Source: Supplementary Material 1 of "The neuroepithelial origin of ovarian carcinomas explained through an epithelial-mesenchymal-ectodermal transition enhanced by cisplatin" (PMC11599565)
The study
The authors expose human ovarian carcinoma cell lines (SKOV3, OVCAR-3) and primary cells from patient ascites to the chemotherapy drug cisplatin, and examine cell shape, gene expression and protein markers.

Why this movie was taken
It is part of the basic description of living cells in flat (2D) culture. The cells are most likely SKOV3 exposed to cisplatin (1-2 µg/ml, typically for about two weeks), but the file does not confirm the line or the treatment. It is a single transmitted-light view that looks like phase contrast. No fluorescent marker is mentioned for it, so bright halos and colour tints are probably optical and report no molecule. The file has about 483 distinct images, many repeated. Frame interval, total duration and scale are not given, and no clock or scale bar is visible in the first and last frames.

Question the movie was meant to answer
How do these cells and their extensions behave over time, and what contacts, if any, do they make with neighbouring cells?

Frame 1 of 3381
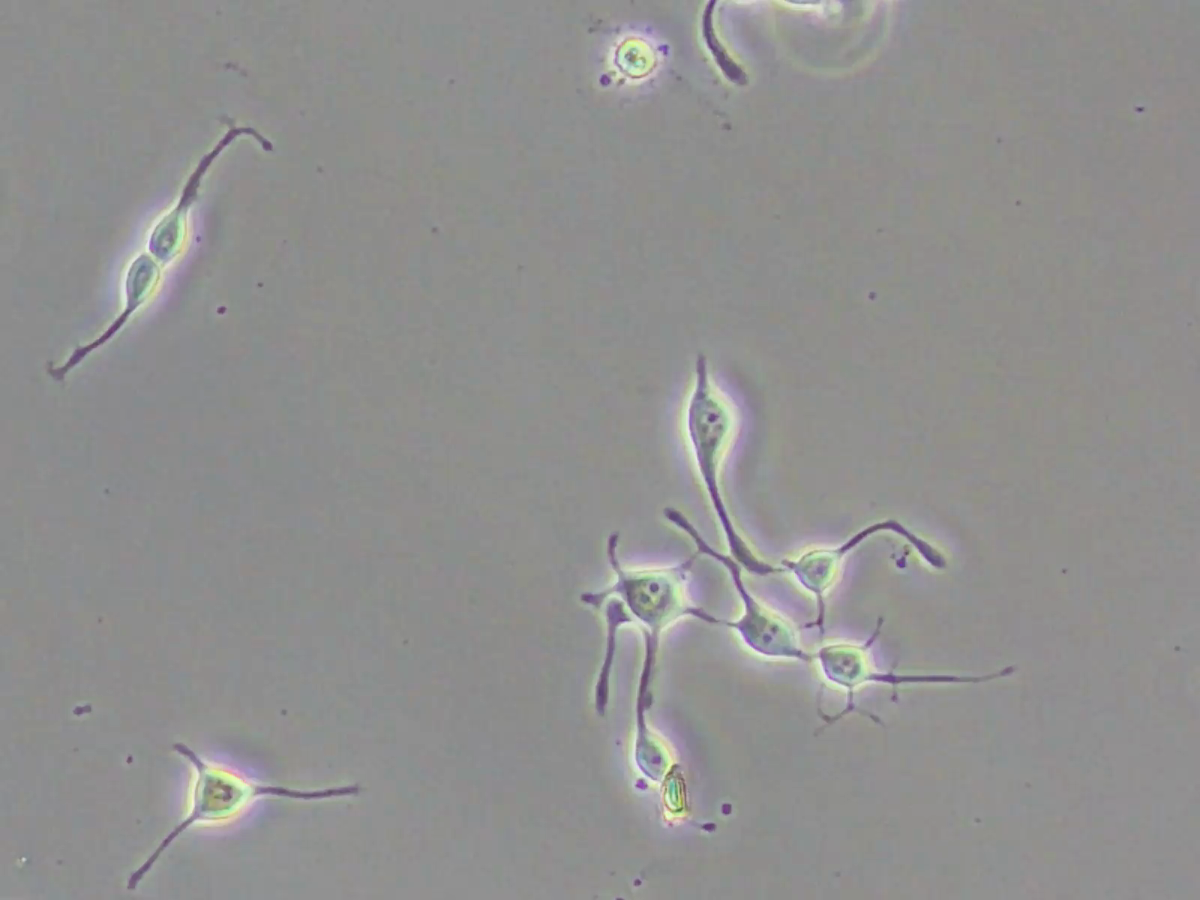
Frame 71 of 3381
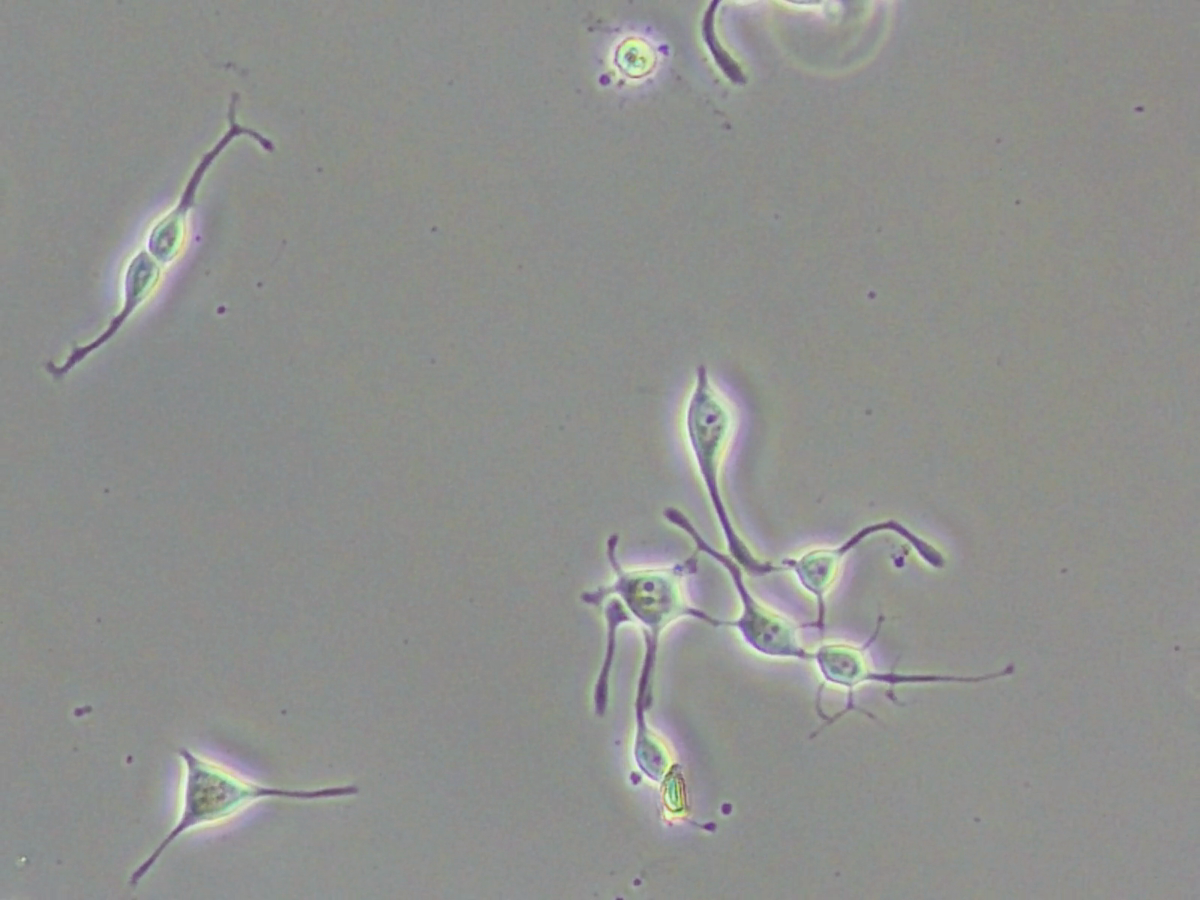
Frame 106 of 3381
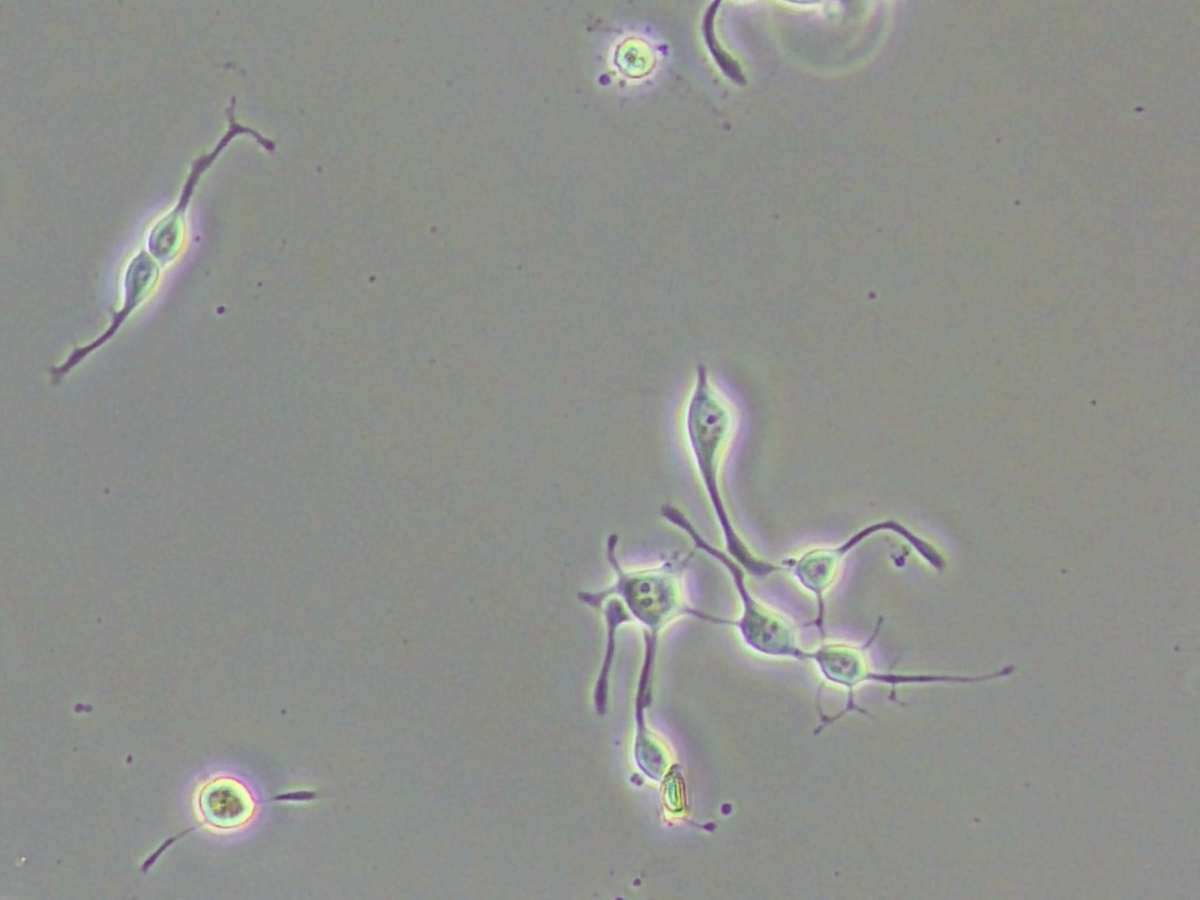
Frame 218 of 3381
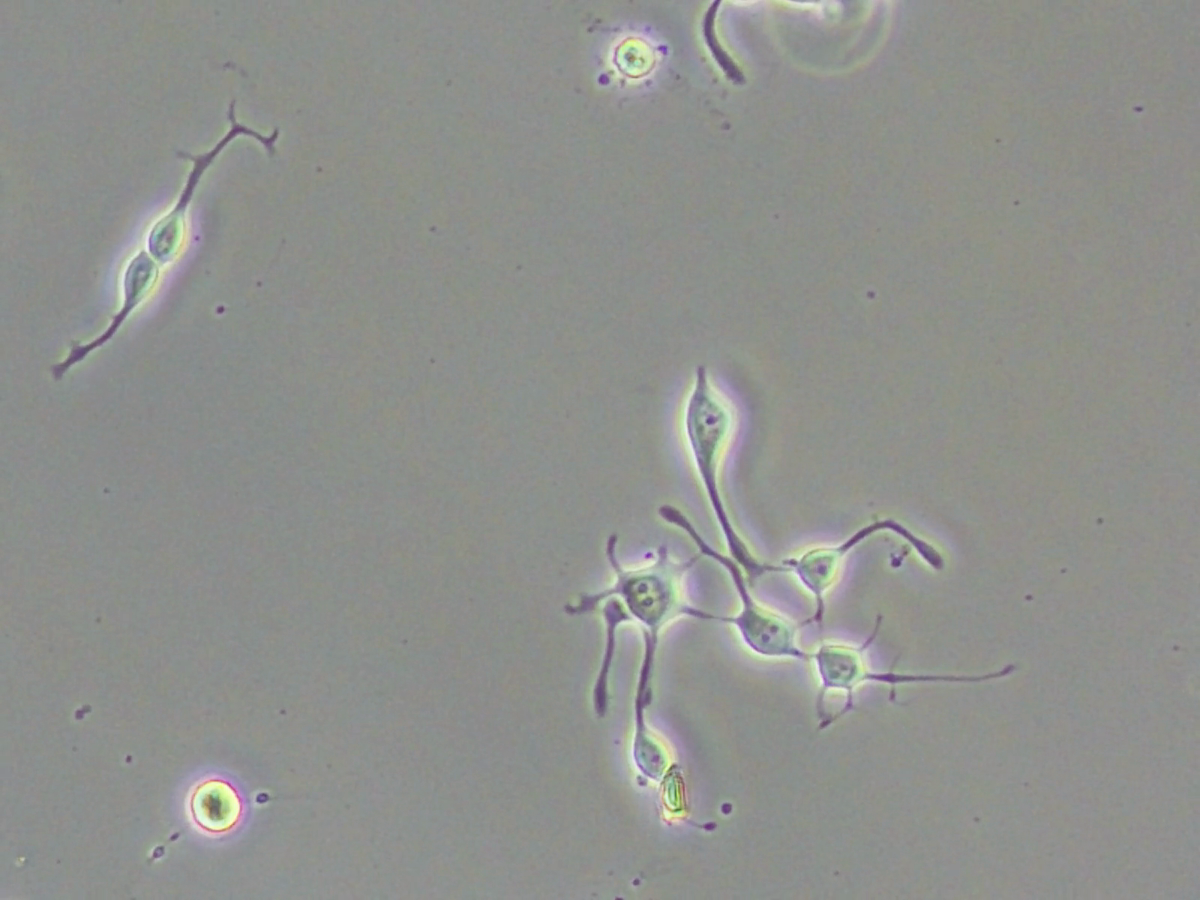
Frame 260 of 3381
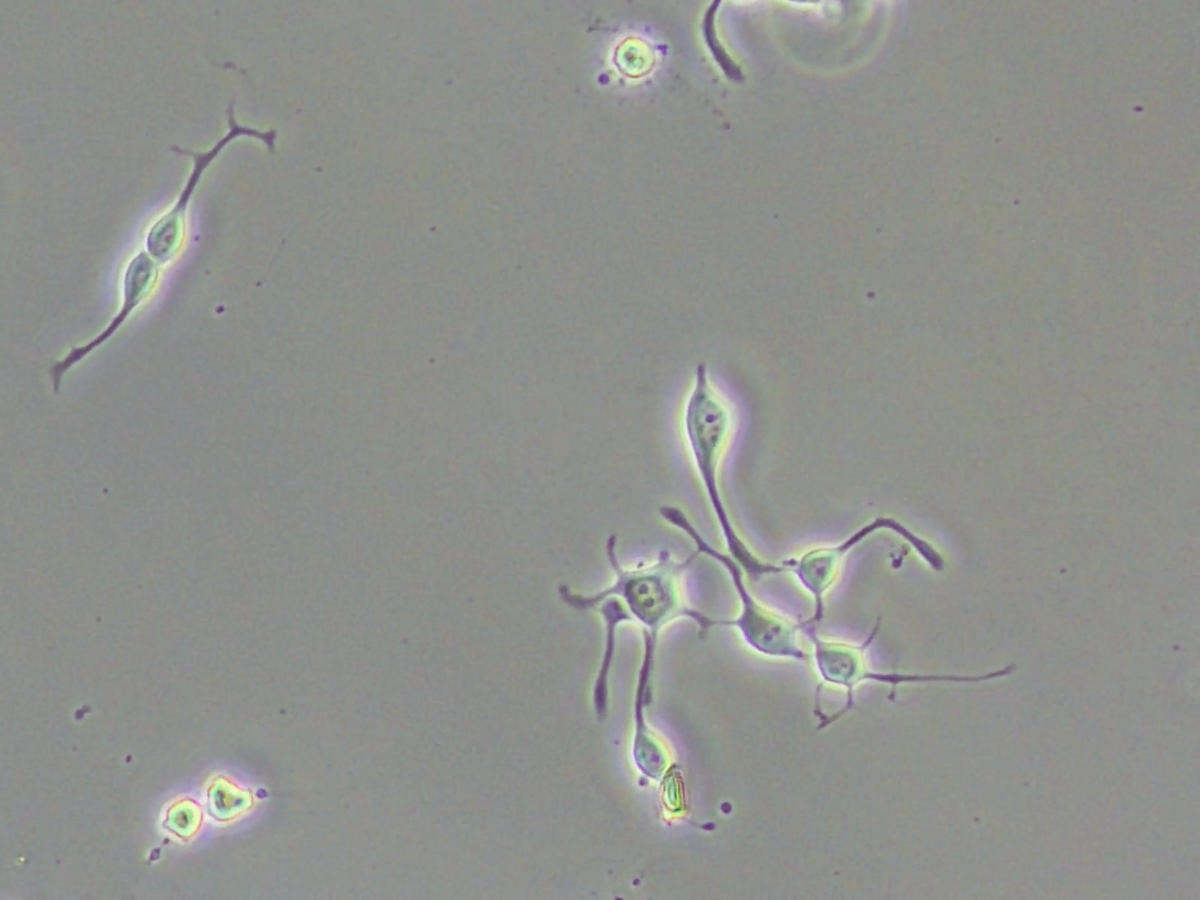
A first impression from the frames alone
The daughters together rebuild all three of the mother's arms, the third long after division. The mother has two long arms and one short corner arm (frames 1-71). After cleavage (by 260), one daughter occupies one long-arm track by 386 and its sister the other by 483-561, ending close to the old tip. The third process becomes clear by about 2411-2437, and its tip lies almost where the mother's short arm ended. Early reoccupation along retraction fibres is known in other cells (PMC7614879). The late return of the short arm, which retracted first before rounding and shows no visible fibre, is not obviously covered by that. Inference: adhesive residue or deposited matrix may keep a positional record well beyond mitosis. A three-way match in one family could still be partly chance.

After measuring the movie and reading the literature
Daughter cell re-grows mother's lost arm along trace
In one dividing three-armed ovarian cancer cell, the daughters quickly refilled the two long arms along visible threads, and much later, on its second try, one daughter grew an arm along the path of the mother's lost short arm, where averaged images suggest a very faint trace.

Limits first: one family, one late arm, no label and no perturbation. Overlap is seen; guidance is inferred.

A solitary cell with two long arms and one short arm rounds up and divides, and its daughters come to occupy all three arm sites (3 of 3). After registration a fixed speck stays within about 0.7 px, so drift does not make the match.

The two long arms are ordinary. They thin to beaded threads that remain visible while the cell is round, and each daughter refills the thread on its own side by 385-559. This is known: daughters respread along retraction fibres into the mother's footprint (PMC7614879). In Material 4, by eye, a beaded long thread and a thin spike are likewise refilled, although the spike's owner is ambiguous.

The short arm differs from the first description. It vanishes by frame 79. The daughter's first attempt, between 1249 and 1297, misses the old tip by about 31 px and later shrinks. A second begins at about 2305-2365. It follows the mother's bent arm to within 1.4 px, and its tip rests 3-5 px from hers until about 2785. It then grows 12-14 px beyond. Rotation about its base gives an equally good fit at 2.2% of angles, a post-hoc test on one arm.

The first reader saw no fibre. Averaging frames suggests a very faint dark line on the old path. Its distal part is about half a grey level dark, darker than all 462 nearby shifted copies in eight windows. Wider tests weaken this. Over the whole field, 1.8-5.0% of placements are as dark in five windows, and two early windows show nothing reliable. With copies kept 20 px from cell edges the fraction is 0.01-0.2%, but edge-matched copies give about 2% in three of five windows. A blind scan did not find the line. The trace is therefore likely, not proven.

I favour a remnant on the dish guiding the second extension, at about even odds. Against it are the off-track first attempt, the overshoot onto ground with no trace, and the single family. A scratch or older matrix is not excluded. A compression ghost is unlikely, as frame differences suggest refresh every 30 frames.

The source paper's text passages and Figures 1, 2a, 2b, 3a and 6a show contacts and 'twin' cells, not arm reconstruction. Long-lived footprints that redirect migrating cells are published (PMC8257581). What is left as new is the late return of one thin arm. It needs many divisions, membrane and integrin labels, and local erasure of the trace.

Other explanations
1. Chance or geometry (about 0.25). FOR: one family; the SW daughter's free sides are limited; it had one NW miss before the match; other small side processes came and went (1297, 1501, 1747). AGAINST: 1.4 px match along a bend, 2.2% by rotation.
2. A scratch, groove or older matrix used by mother and daughter alike (about 0.15). FOR: no frame predates the arm. AGAINST: no line found beyond the mother's tip. Not excluded.
3. The trace is a compression ghost or halo texture, and the arm's match has another cause (about 0.05-0.1). FOR: half a grey level, near the halo, moderate edge-matched null. AGAINST: frame differences repeat every 30 frames (0.48 at lags 5 and 10 kept frames), suggesting picture refresh. A dish-frame versus sensor-frame test was not resolvable, since drift runs almost parallel to the arm. Drift cannot explain the arm match.
4. Inherited internal polarity (low). AGAINST: the cell rounded fully and the first new process was off-track. Not directly tested.

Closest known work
Nearest: PMC7614879 (opened). It states that retraction fibres and mitotic adhesions are a memory of interphase shape, and daughters respread along them into the mother's footprint; Ras severs fibres and impairs this. Same: the two early arms. Left as new: late return of one thin arm whose fibre was not visible in single frames.
PMC8257581 (opened): motile MDCK and Caco2 cells leave long-lived footprints that attract later movement, with overshoot at the edge. Same: long-lived path memory. Differs: migration, not arm regrowth across a division.
PMC7619237 (opened): 'isomorphic' divisions keep elongated shape through mitosis. Differs: this cell body rounds completely.
PMC5290330 (abstract opening only): both neuroepithelial daughters regrow a process after division; no trace in the part read.
PMC9786993, PMC11081009 (search summaries only): retraction fibres are left behind by cells or retracted protrusions.

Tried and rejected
- First overlay and speck tracking failed (NaN); redone in a check.
- Idea that the E daughter's kinked extension followed an older trace: no dark ridge there beforehand.
- Trace beyond the mother's short-arm tip: none found.
- Blind ray scan for the darkest direction was dominated by halo and sister cell and did not pick out the trace. The trace is supported only by tests on the known path.
- Local translation null (462 copies) looked very strong; the field-wide null is weaker, 1.8-5.0%, and fails at 97-133 and 253-312. Edge-matched and quiet-area versions in a check. Copies overlap and the windows share one static background, so these fractions are not independent p values.
- Whether the first off-track process left a trace: confounded by halo.
- Materials 2 and 5 have no suitable armed adherent cells; in Material 3 pairs are already divided; a cropped division in Material 4 was not counted. No trace analysis was run on Material 4.

